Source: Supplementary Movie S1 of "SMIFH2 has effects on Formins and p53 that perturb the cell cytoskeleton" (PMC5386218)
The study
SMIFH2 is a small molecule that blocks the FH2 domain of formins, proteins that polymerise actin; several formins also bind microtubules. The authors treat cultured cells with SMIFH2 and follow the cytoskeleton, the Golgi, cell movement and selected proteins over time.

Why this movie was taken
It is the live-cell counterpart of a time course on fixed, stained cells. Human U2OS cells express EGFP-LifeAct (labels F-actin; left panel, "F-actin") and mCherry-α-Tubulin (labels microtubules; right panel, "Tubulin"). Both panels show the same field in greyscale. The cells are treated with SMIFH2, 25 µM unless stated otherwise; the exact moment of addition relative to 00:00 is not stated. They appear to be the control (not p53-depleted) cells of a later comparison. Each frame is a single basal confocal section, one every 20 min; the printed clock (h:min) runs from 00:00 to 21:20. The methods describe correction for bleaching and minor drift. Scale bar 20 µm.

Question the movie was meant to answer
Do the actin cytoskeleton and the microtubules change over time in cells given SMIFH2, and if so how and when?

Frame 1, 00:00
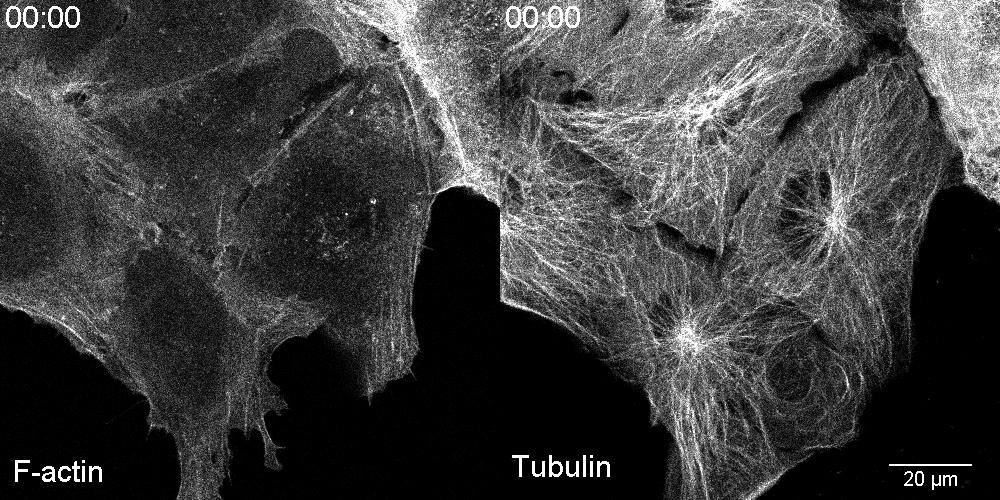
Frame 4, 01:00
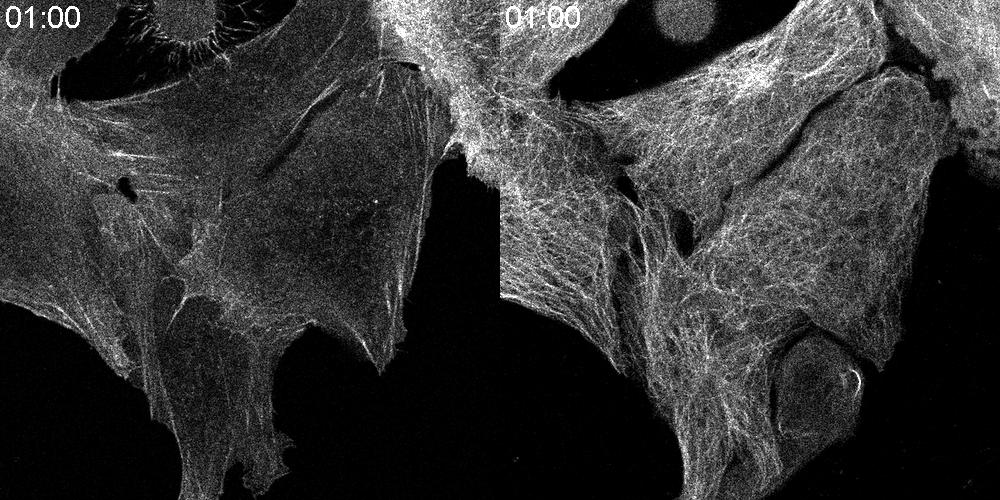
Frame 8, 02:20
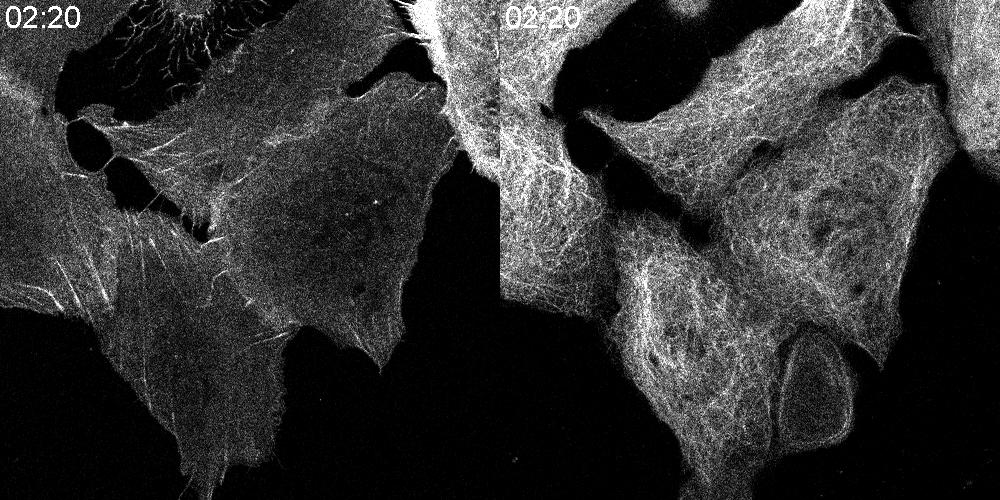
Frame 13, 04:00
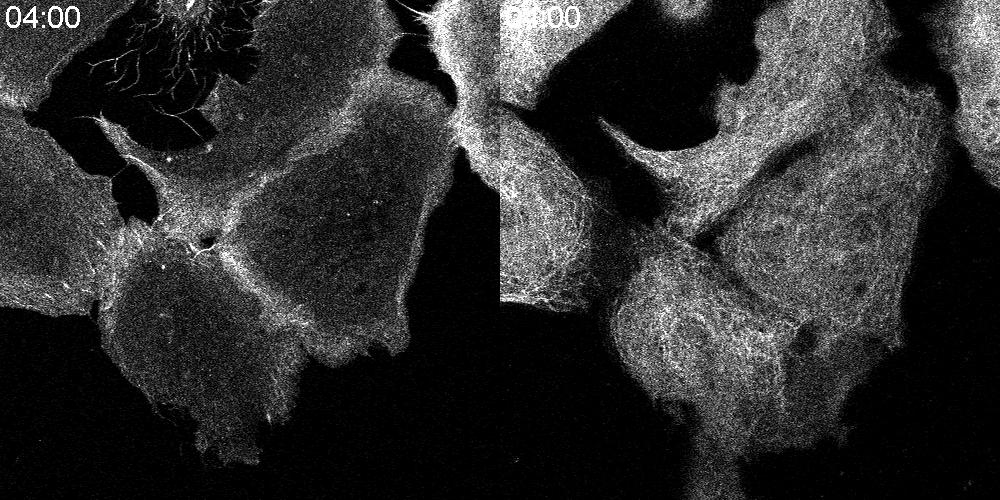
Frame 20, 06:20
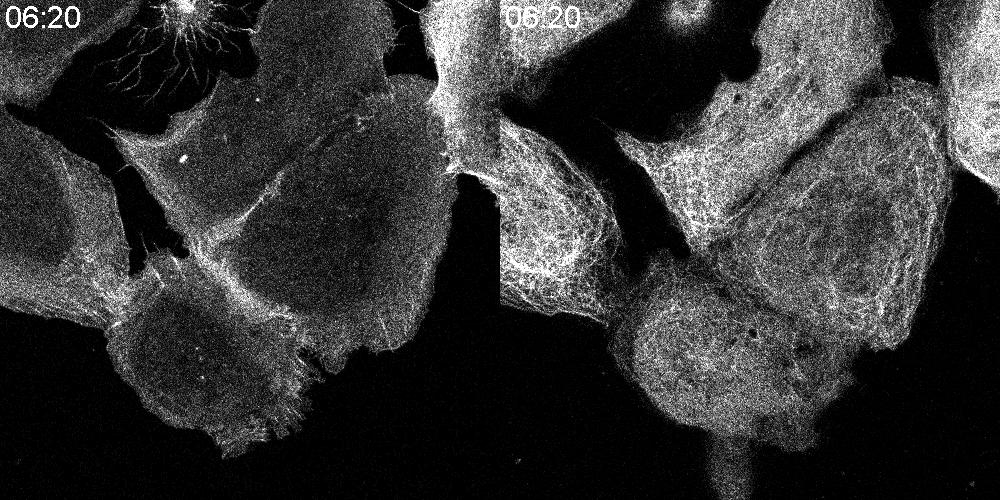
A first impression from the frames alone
Radial microtubule asters disappear before the long actin bundles, although the drug targets actin polymerisation. Seen: bright radial foci in three cells at 00:00-00:20 are gone or blurred by 01:00, while LifeAct bundles stay sharp and even sharpen beside the left cell until about 01:20; the long bundles are lost by 04:00. Nuclear shadows return without asters at 01:40-02:20, so focus is not the whole explanation. Inference: centrosomal anchoring or nucleation, or a microtubule-stabilising formin function, may be more sensitive than pre-existing stress fibres, which crosslinks and myosin can hold for a while. This would be an order of events opposite to the simple actin-first expectation. The addition time is unknown and there is no vehicle control.

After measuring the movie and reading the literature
Microtubule stars fade before most actin cables
In one filmed field of cells given a formin-blocking drug, the star-shaped microtubule arrays of three cells faded within about an hour while long actin cables lasted roughly an hour longer, but in the companion films this order held only in some cells, and neither the cause nor a no-drug comparison was tested.

The tests that would settle this cannot be run here: there are no stacks, no vehicle film with these markers, no known addition time and no centrosome marker. What follows is an order seen in pictures, not a cause.

In U2OS cells microtubules often radiate from the centrosome and long actin cables line the edges. In the main SMIFH2 film all three scored asters stand above a null from random positions at 00:00-00:20 and all three are below it at 01:00. The lower cell touches the threshold again at 01:20. Microtubules stay dense, so the array changes shape before polymer is lost. In both actin regions cable alignment rises until about 01:00-01:20, then declines; by eye cables vanish between 02:20 and 04:00. The first reader's observation therefore stands for this field.

The companion films narrow it. Across three panels, 6 of 8 detected asters are below the null at 01:00, while 7 of 8 actin regions keep at least 95% of their alignment. Paired by cell, the aster goes first in 3 of 5, one is ambiguous and one goes against. One further knockdown cell loses actin alignment from 00:20, and in another a perinuclear focus persists to 03:00. Three of the six lost asters later recross the null on one score.

Focus is the main rival, because each frame is one basal section. The plane did move in knockdown panel #2. But one panel #1 cell keeps its nuclear shadow while its core fades and edge rings form, so focus is unlikely to be everything. The 1 h projection without obvious asters gives only weak help, since few vehicle cells in that figure show one.

The source paper already shows the coarse order: phalloidin reduced at 1 h, microtubules diffuse with strong stress fibres at 2 h, lamellipodia at 4 h. Total F-actin thus falls early, which contradicts a simple 'microtubules first'. Fig. S1A at 2 h does not fully match Fig. 1A, and Figs 2 and 6 show microtubules returning at 4 h in HCT116 cells. The paper does not name or time aster loss.

Persisting cables need not mean that centrosomes are more sensitive: SMIFH2 also inhibits myosin 2, with stress fibres preserved as traction falls, and GEF-H1 could reinforce cables (abstracts). Neither was tested. I rate this a modest refinement of a known drug effect, limited to the cells counted.

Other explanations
1) Focus or centrosome height change as sole cause: about 20%. For: radial fibres and perinuclear holes fade together in main right; the LifeAct nuclear shadow of shp53 #2 disappears by 00:40, so its plane moved; foci sometimes return. Against: shp53 #1 mid nuclear shadow steady, rings form, debris width steady.
2) Spontaneous centrosome/array change or imaging stress, not drug: about 15%. No vehicle film. Against: similar timing in three panels.
3) Bleach correction, scaling, scoring noise: about 5%. Scores are ratios or orientations and saturation is 0.5-1.5%, but several cells lie near the null.
Mechanisms inside the best reading, not exclusive and all untested: GEF-H1 released from disturbed microtubules briefly reinforcing cables (30%; known mechanism, abstracts); myosin 2 inhibition with cables left non-contractile (40%); centrosome- or formin-specific sensitivity as first proposed (15%).

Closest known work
Nearest opened: PMC5386218 (source). Same cells, drug and broad order (microtubules diffuse at 2 h with stress fibres, fibres gone at 4 h). What is left: a 20 min resolved fading of asters while polymer remains, in 3 of 3 main-field cells, with aster first in 3 of 5 paired cells.
PMC8121067 (opened, passages): SMIFH2 lowers traction within 10 min with stress fibres well preserved and inhibits myosin 2; no microtubule timing in the passages read. PMC10218792 (opened, passages): review by the senior author, restates the cycles; no aster/cable order in passages read. PMC7186844 (opened, passages): in platelets stress fibres are lost within 30 min and the resting microtubule coil is retained, the opposite order in another cell type. PMC8639558 (opened, passages): in neurons formin inhibition reduces F-actin and microtubule acetylation; no asters. PMC7668531 (searched, no SMIFH2 match). Abstract only: PMC4074188 (Cep192 loss shifts microtubules from centrosomal to non-centrosomal), PMC7399486 (GEF-H1, RhoA).

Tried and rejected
My earlier statement that the lag repeats clearly in shp53 #2 was too strong: coherence in its L and R regions falls to 0.450 and 0.445 by 01:40, only the seam lasts (0.634 at 01:20, 0.439 at 03:40), and R keeps a radial score of 0.20-0.22 to 01:40 in the wider search. The wider searches miss asters plain by eye; the tracked score still misses 2 of 10. Lower-cell scores up to 0.261 at 02:00 lie at a search-box corner. Core brightness can follow a bright patch, so a recrossing need not be a centrosome. Ridge strength did not follow visible cable loss. Perinuclear LifeAct spots: 36, 26, 34, 29, 26 in frames 1-5, no trend. Debris readings elsewhere were caption text or noise. shp53 #1 bottom nuclear value includes background. First script gave no output.

